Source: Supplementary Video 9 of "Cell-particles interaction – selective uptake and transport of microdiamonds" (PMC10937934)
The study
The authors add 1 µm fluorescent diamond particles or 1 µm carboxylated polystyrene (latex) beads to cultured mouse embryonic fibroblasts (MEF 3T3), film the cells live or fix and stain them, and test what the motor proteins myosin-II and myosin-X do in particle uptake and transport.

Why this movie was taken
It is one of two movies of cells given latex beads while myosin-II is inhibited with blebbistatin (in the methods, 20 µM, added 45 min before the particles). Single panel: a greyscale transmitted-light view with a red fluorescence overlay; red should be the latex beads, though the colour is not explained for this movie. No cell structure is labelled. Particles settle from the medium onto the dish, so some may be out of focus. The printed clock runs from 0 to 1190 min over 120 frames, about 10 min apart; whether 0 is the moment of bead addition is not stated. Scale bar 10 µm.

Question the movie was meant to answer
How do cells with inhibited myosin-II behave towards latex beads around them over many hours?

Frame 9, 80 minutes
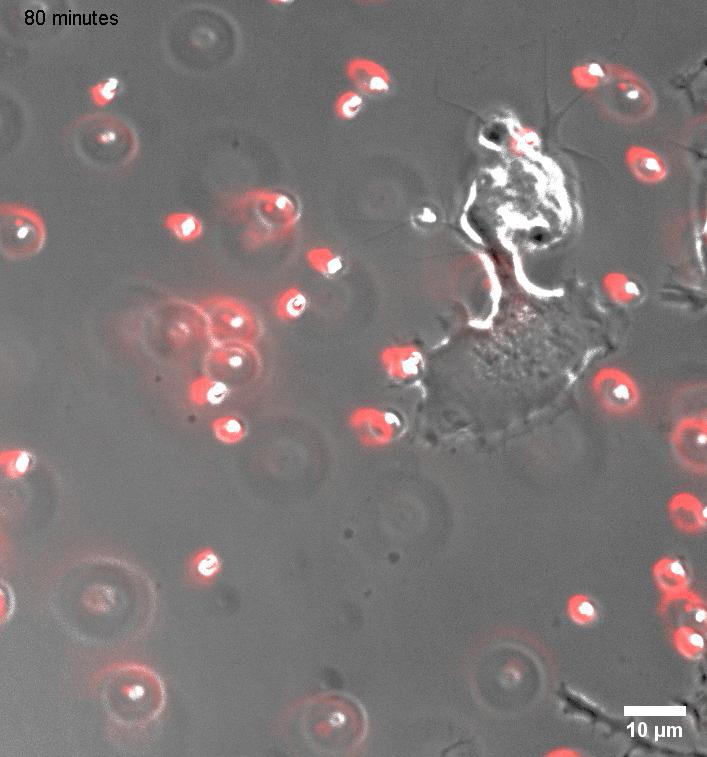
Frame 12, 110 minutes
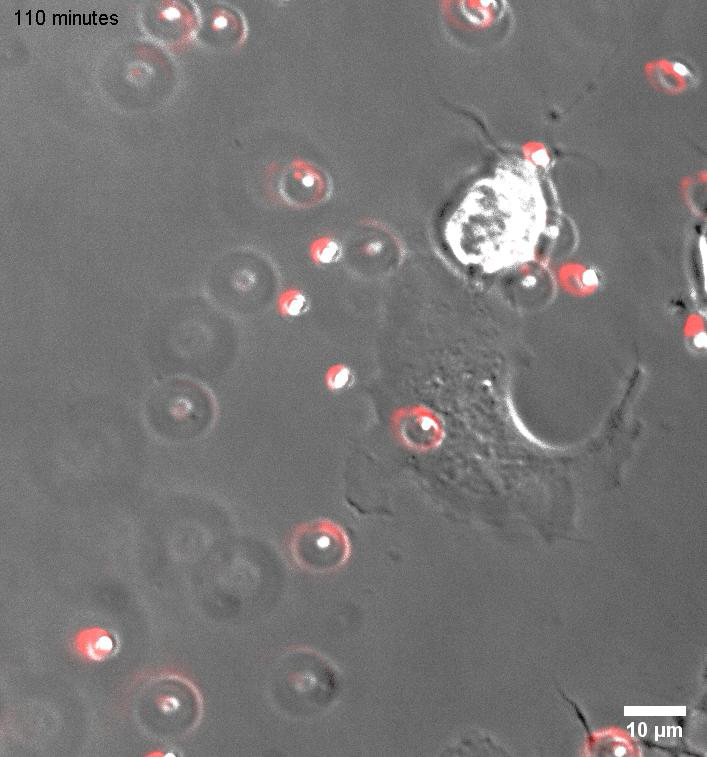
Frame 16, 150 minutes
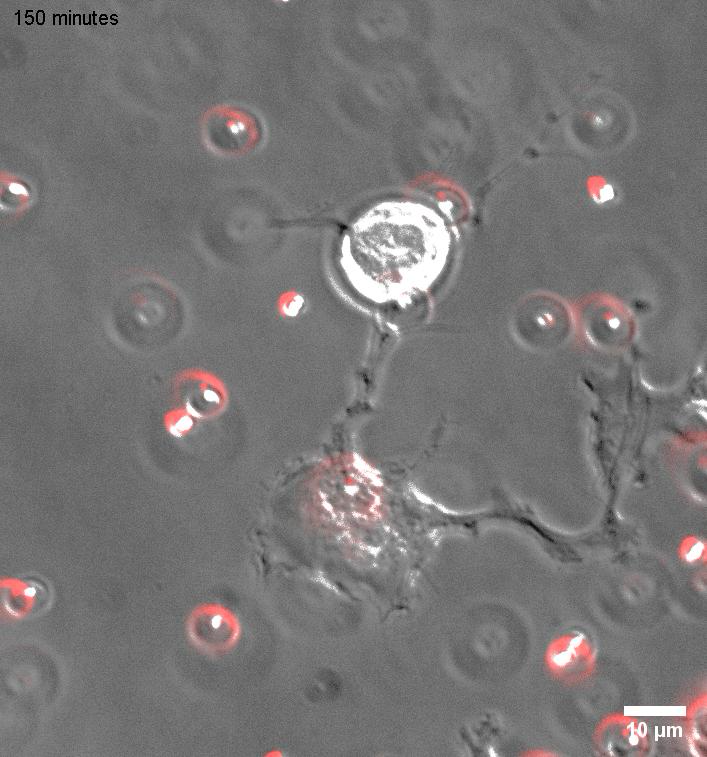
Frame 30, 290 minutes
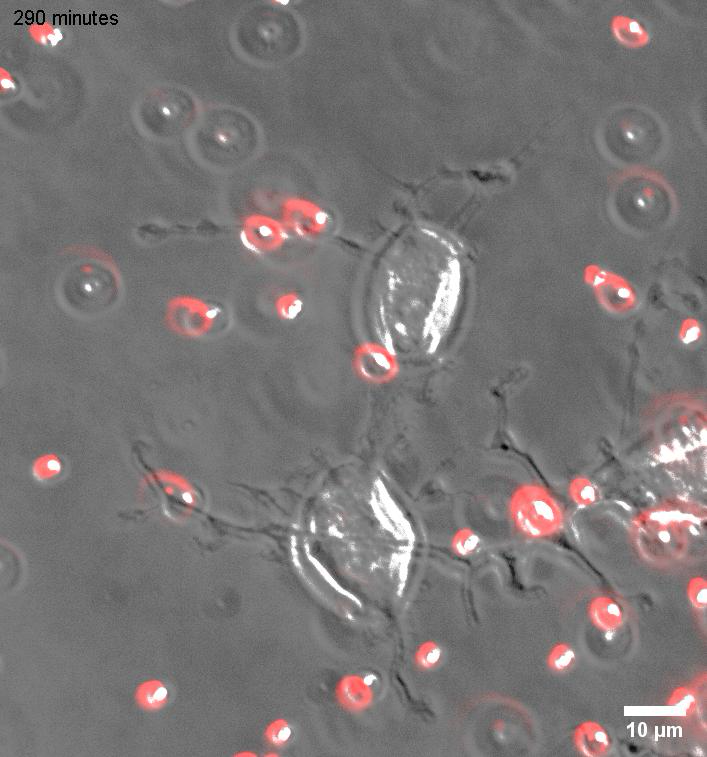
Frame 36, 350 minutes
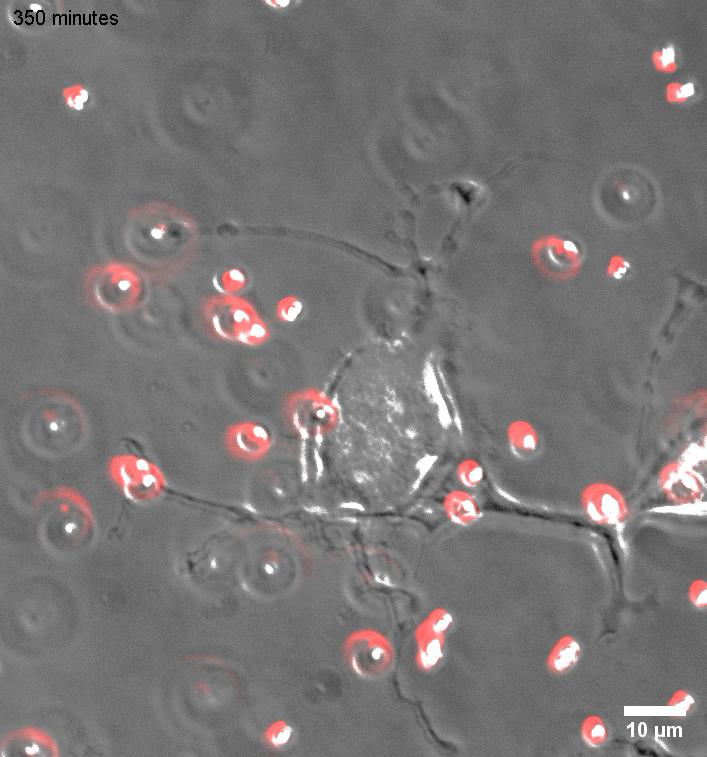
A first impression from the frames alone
A completed-looking division reverses about four hours later, and the merger takes only 10-20 min. Seen: two lobes form by 50 min, the connection thins to a strand a few micrometres wide by 150, and the daughters adopt different shapes. They look separate at 290, share a broad waist at 300 and form one mass by 310. Two smooth round outlines lie side by side in that body from about 1000 min. Known: blocking myosin-II commonly gives binucleate cells. The less ordinary part is a long stable pause followed by abrupt opening. Inference: the thin strand stayed a cytoplasmic bridge that held until something tipped the balance, such as loss of the sibling's rounded state, which is visible at 290 just before merging. Re-fusion or one cell crawling over the other is less likely but not excluded. The earlier notes already report the reversal; the abrupt trigger is the new emphasis.

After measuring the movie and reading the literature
Dividing cell's halves rejoin four hours later
In one of two divisions seen, a fibroblast treated to block its myosin-II motor pinched into two bodies that stayed joined by a strand a few micrometres wide for over two hours, then came back together within about 20-30 minutes into what looks like one cell, later with two nucleus-like ovals.

What could not be tested comes first. Nothing labels membrane, midbody or DNA, there is no untreated division, and only two divisions were seen, both in one dish field. One merged; the other did not while in view.

Fibroblasts with blocked myosin-II often finish mitosis with two nuclei in one cell. Here a round mitotic cell elongates at 30 min and pinches into two lobes by 40-60 min. The upper body stays round and bright while the lower one spreads. A neck is visible at 80 min; at 110-130 min the lower cell's sheet reaches the upper one, and frames 11 and 15 are out of focus. From 150 to 280 min a strand a few micrometres wide lies between them, hidden in part or unclear at its lower end around 200-230 min.

At 280-290 min the upper body flattens and elongates and the strand broadens. At 300 min there is one granular body with a waist of 12-13 µm, and at 310 min one rounded outline with no visible internal edge. Rough projected areas are compatible with both bodies being included. Frames around the event are aligned and in focus. The body stays single in the sampled frames to the end. Two nucleus-like ovals are clear at about 970-1150 min, but cannot be traced back to the merger.

The observation is confirmed, with two corrections: the thin-strand pause lasted about 130-140 min, and opening began one frame or more before the waist appeared.

The best explanation for this one event is late cytokinesis failure: the furrow closed down, abscission did not follow, and the bridge reopened. Cytoplasmic continuity through the strand is inferred; the strand also resembles the beaded tails these cells form elsewhere. One sister lying on the other, or true re-fusion, is less likely but not excluded. The proposed trigger, loss of the sibling's rounded state, fits the order of events in one case and is untested; flattening could be part of the reopening.

Replication goes against a general rule. Video 8 is the adjacent region of the same field, and its division at 810-830 min had not reversed about 360 min later for the daughter in view, though its sister left the frame. Videos 5, 6, 7 and 12 show no division in the frames sampled.

Supplementary Fig. 5b prints three stills of this movie, with two bodies at 4 h and one at 8 h, without comment; the text does not mention it. Furrow regression giving binucleate cells is known (PMC5412395). Only the timing in this single cell is left as new.

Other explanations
1. No cytoplasmic merger: one sister crawled onto or tightly against the other. About 14%. For: transmitted light cannot show a membrane, and in Video 8 a cell body moves along its own tail, so the upper body could have slid down the strand. Against: no internal edge in frames 31-38, one smooth outline, and no separation in the sampled frames over about 15 h.
2. Abscission finished and the sisters later fused: about 7%. For: the bodies look separate, and the strand is not clearly joined at frames 23-24. Against: a strand is present in most frames; proliferating fibroblasts rarely fuse (established knowledge).
3. The ovals are vacuoles, or the mother or one daughter was already binucleate: about 4%. Nuclei are not resolvable before the merger.
4. Imaging artefact (field jump, focus, spliced frames): below 1% for the merger. Frames 28-33 are in focus and aligned to within a few pixels, and debris and tails persist. Focus loss limits what can be said for 100-140 min.
Possible contributor, inferred: partial myosin-II inhibition. Blebbistatin is blue-light sensitive (PMC4886532, abstract only), and the Methods list 470/40 nm excitation for the diamond cube and the green channel; whether it was used in this movie is not stated.

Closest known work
Nearest paper opened: PMC5412395 (passages), a review; time-lapse of v-Src cells shows cytokinesis failure by cleavage furrow regression giving binucleate cells. Same outcome and route. Differs: cause is v-Src, and the passages read do not describe a long pause followed by quick reopening. What is left as new is only this timing (about 130-140 min of thin strand, then 20-30 min to merge) in one blebbistatin-treated cell.
Abstracts only, not opened: PMC5192180, abscission checkpoint failure gives incomplete abscission and a binucleate outcome; PMC12217976, BLM-deficient cells ultimately abandon cytokinesis; PMC3672163, MKlp2 requires myosin-II to reach the equatorial cortex and promotes stable furrow ingression.
No search hit reports this timing in 3T3 cells, but the searches cover open-access titles and abstracts only.

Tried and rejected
Frame splice or stage jump at the merger: rejected. Tracking two nuclei from 310 min: failed, granules hide them. Looking for nuclei in the lower daughter before the merger: not resolvable. Independent repeat in Video 8: it is the same field, and its division did not reverse in view. Untreated control division: none seen in sampled frames of Video 7. Automated areas not attempted; sizes are by eye. One search of the paper for division terms returned nothing even for words it contains, so the paper was read in parts instead.

